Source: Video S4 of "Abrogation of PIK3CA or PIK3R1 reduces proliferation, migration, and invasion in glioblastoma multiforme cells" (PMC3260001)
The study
The authors use lentiviral shRNA to lower PIK3CA (PI3K catalytic subunit p110α) or PIK3R1 (regulatory subunits including p85α) in human cancer cell lines, and test growth, migration and invasion.

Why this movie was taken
It belongs to a set comparing migration of SKMG26 glioblastoma cells on fibronectin-coated wells. The set covers untreated cells, empty pLKO.1 vector, PIK3CA shRNA, two PIK3R1 shRNAs, and both genes targeted together. If this is Video S4, the cells carry PIK3R1 shRNA 1; the treatment cannot be confirmed from the frames. Single panel, transmitted light, no fluorescent marker. Coloured dots mark cells followed by hand with the ImageJ Manual Tracking plug-in, and coloured lines show their paths; colours only tell tracks apart and are reused. Imaging began 48 h after plating, one image every 5 min for 24 h according to the methods; the file has 144 frames, so its frame interval or duration is uncertain. No clock or scale bar.

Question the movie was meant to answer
How do individual cells move on fibronectin over time, how far and how fast, under this treatment?

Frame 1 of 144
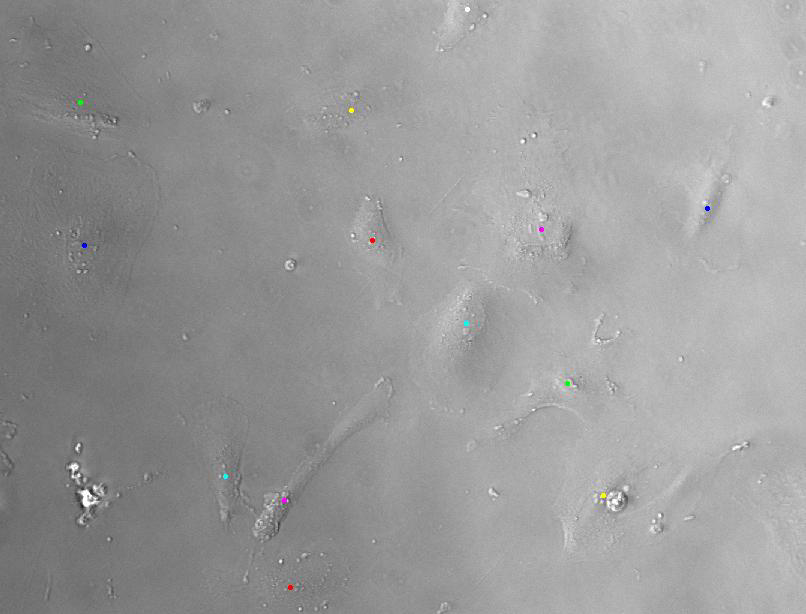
These are human SKMG26 glioblastoma cells, plated sparsely on fibronectin, which they normally grip through integrins. To crawl, such a cell pushes out an actin-rich lamellipodium, anchors it with new adhesions, pulls its body forward with myosin, and releases its rear. In many cells, class I PI3K supports this: p110α makes PIP3 at the membrane, which helps activate Rac and Akt signalling. The p85α subunit both stabilises p110α and restrains it until receptors recruit the complex, so losing PIK3R1 need not simply mimic losing PIK3CA. The movie asks how far and how fast single cells travel, probably under PIK3R1 knockdown, though nothing in the frame confirms the treatment.

About two days after plating, the cells are attached and mostly separate, with room to move. Their shapes differ: several are spread so thin that only granules, probably vesicles and organelles around the nucleus, stand out, while others are spindle-shaped. The clearest polarity is in the cell whose thick, granular body sits at one end of a long, smooth process with a broadened, ridged tip. That tip may be a leading edge, but it could also be an anchored tail. Only the starting dots are present, so no cell's direction or speed is known yet.

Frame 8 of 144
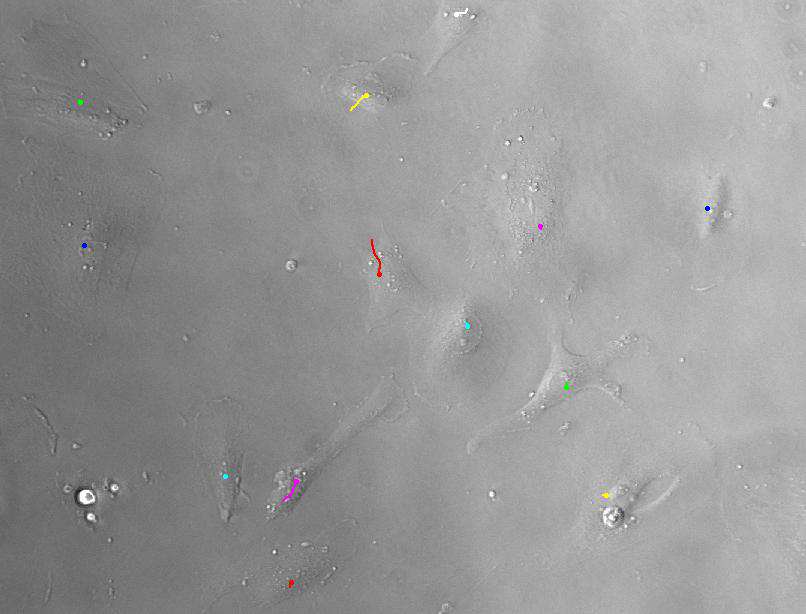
The population is splitting into crawlers and cells that stay put, though staying put does not mean being inactive. The central spindle cell travels farthest: it spreads a thin, forked lamella away from its narrow rear, and its granular body follows over several frames. The upper flat cell opens a broad ruffled lamellipodium and its body shifts the same way, as expected if actin assembly at one edge sets direction.

The long-process cell now answers the earlier question: its body advances along the process while its rear shortens, so the broadened tip is probably the front, with myosin pulling the body toward it.

The star-shaped cell instead stretches arms in several directions with concave edges between them, and its body hardly moves, probably because opposing adhesions share the tension. The large granular cell elongates and its contents shift, yet its track point barely moves, so the track may understate its motion. Several other cells stay in place. Without a confirmed treatment or control, none of this can be assigned to PIK3R1 loss.

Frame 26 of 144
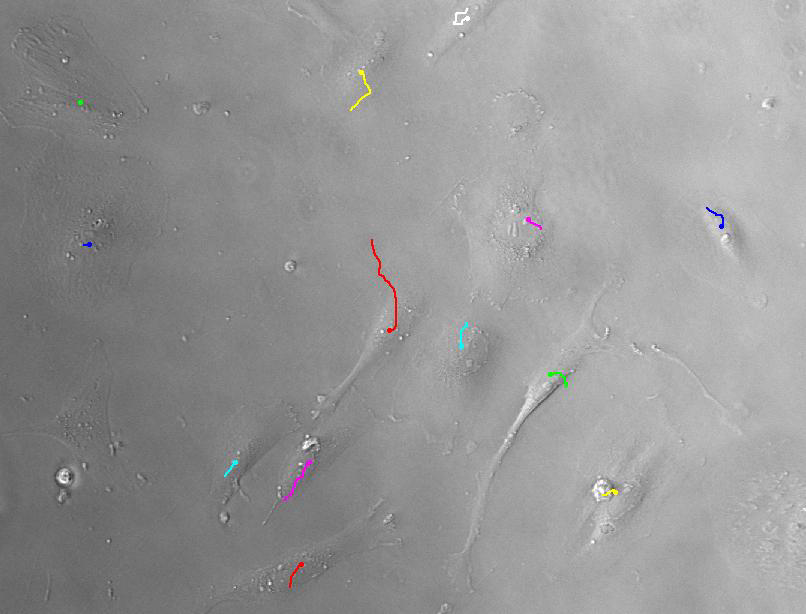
Crawling here is a cycle, and protrusion and body movement do not have to coincide. The star-shaped cell shows this best: one arm lengthens greatly and another draws out into a thin, beaded strand, yet its body shifts only slightly. It becomes almost bipolar, so probably anchored ends still pull against each other. The strand may be failing to retract, or thinning after its actin support weakened.

The central cell keeps travelling, then nearly stops over the last few frames. It has already lost its broad side toward the flat neighbour and sent a narrow process another way. This looks like repolarisation, with Rac-driven actin assembly probably moving to the new front; contact with the neighbour might contribute.

The upper flat cell turns and slows after losing its clear ruffle, so its polarity was short-lived. The long-process cell's body still advances toward its front, which shortens and spreads into a broad sheet, so the body is catching up with a stalled tip. Bright refractile material gathers out of the granular cluster at the leading side of its body and moves with it; vesicles or debris carried on the cell are both possible. The large granular cell's granules gather around its centre with little net travel.

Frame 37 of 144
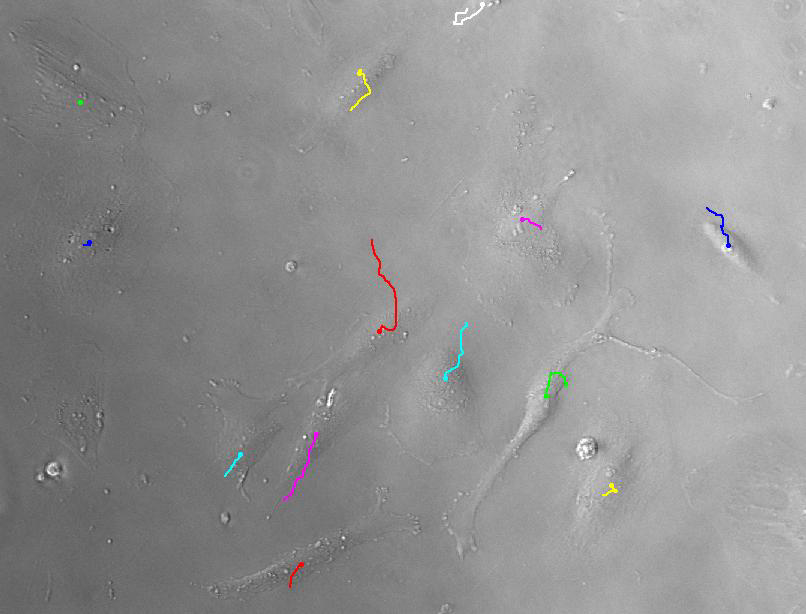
The flat neighbour of the central cell has now polarised and started to crawl. A broad lamella with a crinkled edge opens ahead of its granular centre, which then follows and slows toward the end. That order fits actin-driven spreading, with new adhesions letting myosin pull the body forward.

The star-shaped cell shows that a long arm need not set direction. Its upper arm extends early while the body shifts toward the opposite, lower process, then stalls. The arm afterwards thins into a beaded strand, and the lower process thickens and spreads a small tip. The lower adhesions are probably winning the pull, although both strands still tether the cell, so rear release may be what limits it.

The central cell barely travels, but its narrow process broadens, supporting slow repolarisation. The lower-right cell stays flat as a round granular body shifts off it; that body is probably a loosely attached or dying cell, and its displacement should not be read as crawling.

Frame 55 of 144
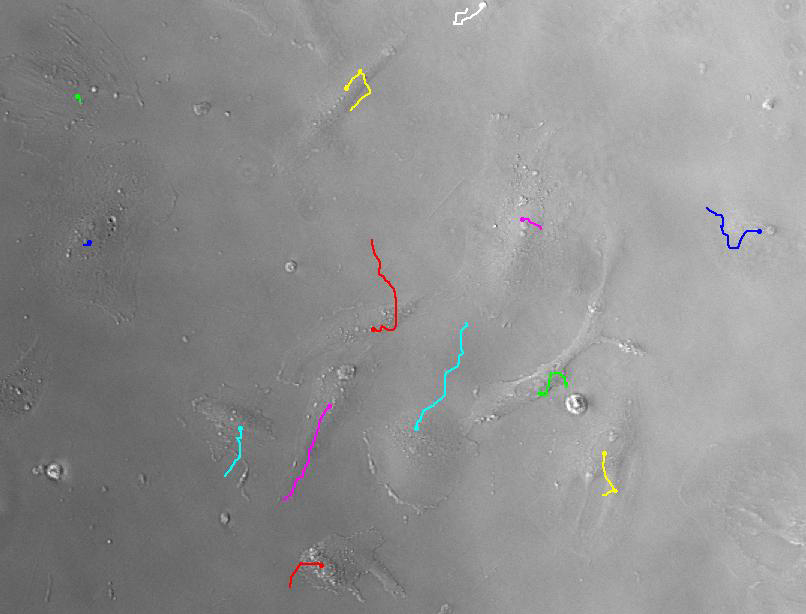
The star-shaped cell overturns my last reading: its lower adhesions were not winning the pull. The spread lower tip lets go, and the process shortens steadily, then swings toward the flat neighbour as a stubby, ruffled extension. The beaded side strand withdraws later, yet the body hardly moves. Releasing an end therefore does not suffice for travel; probably the remaining upper arm still holds the cell while no new front pulls steadily.

The flat neighbour keeps crawling, with its granular centre following a broad, crinkled front that persists throughout. Sustained actin assembly and adhesion turnover probably make this cell's movement directional.

The elongated cell at the bottom first retracts its tail and becomes compact, then opens a ridged fan at the opposite end, and its body shifts that way. Stored tension, once released, may free membrane and actin for the new front. The rightmost spindle cell also flattens as it turns, while the central cell broadens its lamella with almost no net travel.

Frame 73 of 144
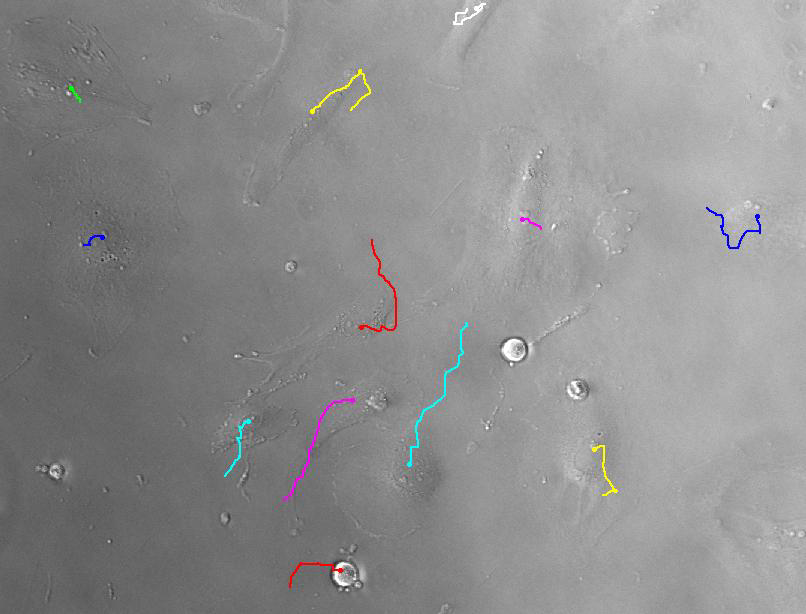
Two cells now give up their grip and round up, which is a different programme from crawling. The star-shaped cell briefly spreads a jagged lamella, draws it in, and becomes a smooth, refractile sphere within a few frames, leaving its upper arm as a beaded strand that later breaks from its spread tip. The bottom cell loses its fan and rounds later, with small blebs around it. Mitotic entry would explain this, because adhesions are then dismantled while cortical myosin and osmotic pressure round the cell. Early death or detachment could look the same until the cells divide, respread or break down. The star cell's last displacement starts while it is still spread and runs mostly sideways to its arm, toward its brief lamella. It therefore mixes a short shift of the spread cell with rounding, and recoil toward the arm alone does not explain it.

The upper flat cell leaves a long near-standstill: its granular centre moves into a long process that had extended well before. Here protrusion comes first and travel follows. The flat neighbour still advances, but more slowly, behind a lamella that becomes a smooth arc. The central cell stretches long, forked processes with little body movement, so its protrusion has not yet become travel.

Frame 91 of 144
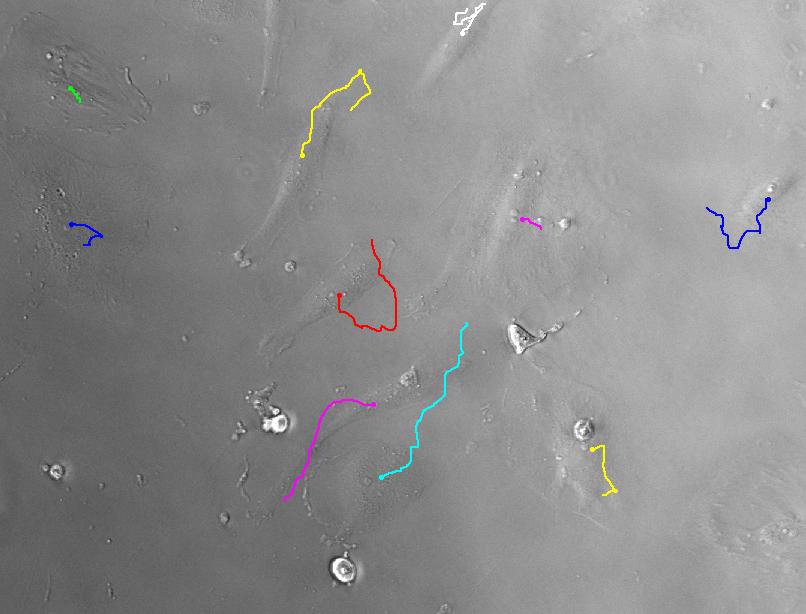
The rounded cells are now taking different courses, and none shows a clear division. The star-shaped cell stays a smooth sphere for about ten frames, blebs violently within a few more, then shrinks to a refractile, angular remnant that keeps its shape and tether. This fits death better than a completed mitosis, though a failed division or slow respreading remains possible. A small ruffled cell beside the long-process cell also rounds, leaving adherent fragments, then pushes out unequal lobes that come and go, which look more like blebs than paired daughters. In such blebbing, actomyosin contraction drives cytoplasm through weak cortex. The bottom cell simply stays round for more than 20 frames. In other movies of this set, dividing cells split after only about two to four frames as spheres, so this is no normal mitosis; an arrested mitosis or detachment remains open.

Crawling continues. The central cell gathers its forked processes into a broader spindle and its body moves again, so protrusion and travel had only been separated in time. The upper flat cell's body moves into its narrow process, while the flat neighbour turns toward a freshly crinkled edge, its granular centre following, as expected if actin assembly shifts there.

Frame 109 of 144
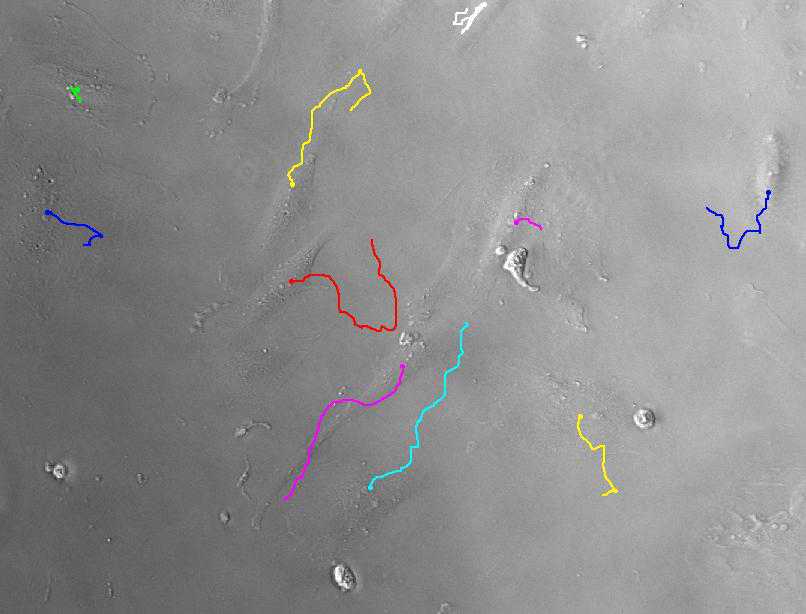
The rounded cells now part ways: two appear to die, while one regains its grip and respreads. The bottom cell ends its long round phase by blebbing, elongates briefly, swells a short-lived pale blister, then shrinks to a granular oval without producing two daughters. The star cell's remnant also swells pale blisters for one frame. This fits death with late membrane failure, possibly after failed mitosis. The small rounded cell instead gathers its lobes into one body, flattens within a few frames and opens a broad, crinkled lamella, leaving scraps behind. It ends as one flat, granular cell, so its blebbing was reversible; it may have left mitosis undivided or recovered from partial detachment.

The star cell's remnant slides toward the large granular cell, and a loose round body there shifts too. Probably that cell's surface or old tethers drag them, since the remnant makes no lamella.

The central cell turns and crawls fastest late in the interval, toward a faint crinkled rim. On contact it displaces a small round body that had stayed fixed until then and carries it along until it is lost among the cell's granules; engulfment and surface capture look alike here. The spindle below it advances early, trailing a long tail, then slows as its rear probably resists release. The lower-right cell's flat body and its attached sphere move apart, so any link between them is loose.

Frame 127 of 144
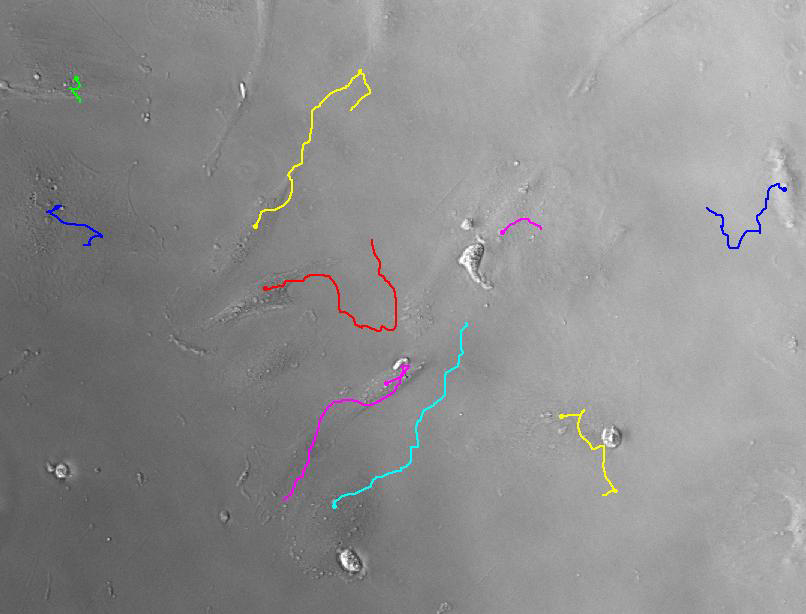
Grip, more than protrusion, now seems to decide where the spindle below the central cell goes. It creeps forward, stalls, then reverses in the last frames as it shortens, carrying its small refractile body back with its former front. Release of front adhesions would let rear tension recoil the cell, though true repolarisation is also possible.

The central cell's fast run ends early: its body stops behind a long process that later shortens and thickens into a ridged wedge. The upper flat cell and the flat neighbour continue in their established directions, so polarity persists in some cells. The upper-left cell narrows from a broad sheet into a thin process with almost no net travel. The respread small cell stays flat, its granules grouped around its centre, and begins to narrow with little travel, so it has survived its rounding.

The star cell's remnant and loose round body shift alongside the large granular cell, supporting passive dragging. The lower-right sphere moves back toward its flat partner and follows it, as expected for a loosely tethered body.

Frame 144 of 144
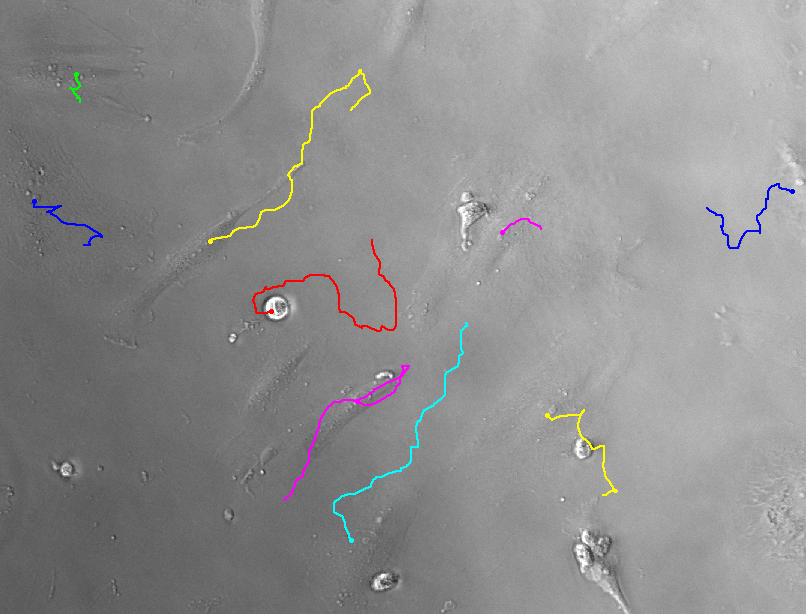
The central cell abandons crawling and rounds up. Its front lengthens, shortens and lengthens again, then both ends withdraw and the body becomes a smooth sphere within a few frames, leaving beaded scraps behind. Adhesion release with cortical actomyosin contraction probably drives this. Mitotic entry is plausible, but of the three cells that rounded earlier two appear to have died and one respread undivided, and the movie ends before this one's fate shows. Its last track step is retraction, not migration. The respread small cell beside it draws out into a spindle, so it has polarised again.

The spindle below keeps moving back along its old path, drawing its refractile cargo behind while extending a long process the other way. That sustained reversal favours true repolarisation over simple recoil. The upper flat cell persists behind its long process, while the flat neighbour turns sharply; the dead oval beside it shifts too, probably carried passively. A newly arrived cell crawls in behind an arc-shaped lamella, carrying several refractile bodies. One of these swells a pale balloon for about nine frames, much like the blisters of the dying cells, so it is probably a dying cell or fragment riding on a live one.

Individual cells therefore range from persistent travel to near-stasis, but neither physical speed nor a PIK3R1 effect can be judged without scale, secure timing and controls.

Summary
SKMG26 cells crawl on fibronectin by spreading a lamella, gripping, pulling the body forward and freeing the rear; actin assembly, integrin adhesions and myosin probably drive these steps. They need not coincide. The central cell travelled early, stalled from about frame 26 while rebuilding its processes, moved again from about frame 75, and rounded at about frame 142. The flat neighbour polarised by frame 37 and kept crawling behind a broad lamella, turning sharply late. The upper flat cell turned early, stood almost still from about frame 17 to 64, then persisted. The long-process cell, later the spindle below the central cell, advanced until about frame 115, then went back along its path from about frame 124. The star-shaped cell stretched opposing arms with little travel. It and the bottom cell rounded by frame 73 and probably died by frame 109. A small ruffled cell rounded at about frame 77, blebbed, then respread from frame 96 and survived. At 5-min intervals the movie would last about 12 h; a 24-h span would require about 10 min per frame. Cells dividing in other movies of the set split about two to four frames after becoming spheres, a delay that would be short for mitosis at 5 min per frame, so the longer interval seems likelier.

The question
The movie answers partly. Path shape and relative distance are clear in frames 26, 73, 109 and 144. The flat neighbour's net displacement is roughly 30% of the field width and fairly direct. The upper flat cell moves almost as far after its early turn (about 28%). The central cell's path is about 40% of the field width but its net displacement only about 15%, because it curves, and the spindle doubles back. The lower-right and rightmost cells shift by about 11–12%; the large granular and upper-left cells, by about 5% or less, barely travel. Rounding and lost tracks distort some values. Physical speed cannot be given without scale and secure timing, and any PIK3R1 effect needs confirmed treatment and controls.

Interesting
First, three tracked cells rounded for about 10 to 24 frames without visible division, much longer than dividing cells in other movies of the set. Two then blebbed and shrank, briefly swelling pale blisters; the third blebbed but respread as one cell (frames 65–104). Death and undivided exit (slippage) are the two known outcomes of a stalled mitosis (PMC3006339), so mitotic arrest could explain all three, but direct apoptosis and transient detachment could too. A histone reporter with a caspase-3/7 dye, compared across controls and rescue, would separate these.

Second, the spindle reversed nearly along its old path (frames 124–144). It may have repolarised, perhaps guided by deposited matrix or by contact, or first recoiled. I am moderately confident of repolarisation, but not of guidance. Imaging Rac activity and paxillin, with labelled fibronectin and isolated cells on patterned lines, could test this.

Third, living cells carry remnants and small bodies: the star remnant beside the large granular cell, refractile material that the spindle kept at its front from about frame 18, and a round body that lay still for 100 frames until the central cell took it along. Passive attachment is likely for the remnant; uptake of small bodies is speculative. A pH-sensitive dye on the debris, with confocal imaging, would distinguish engulfment from dragging.

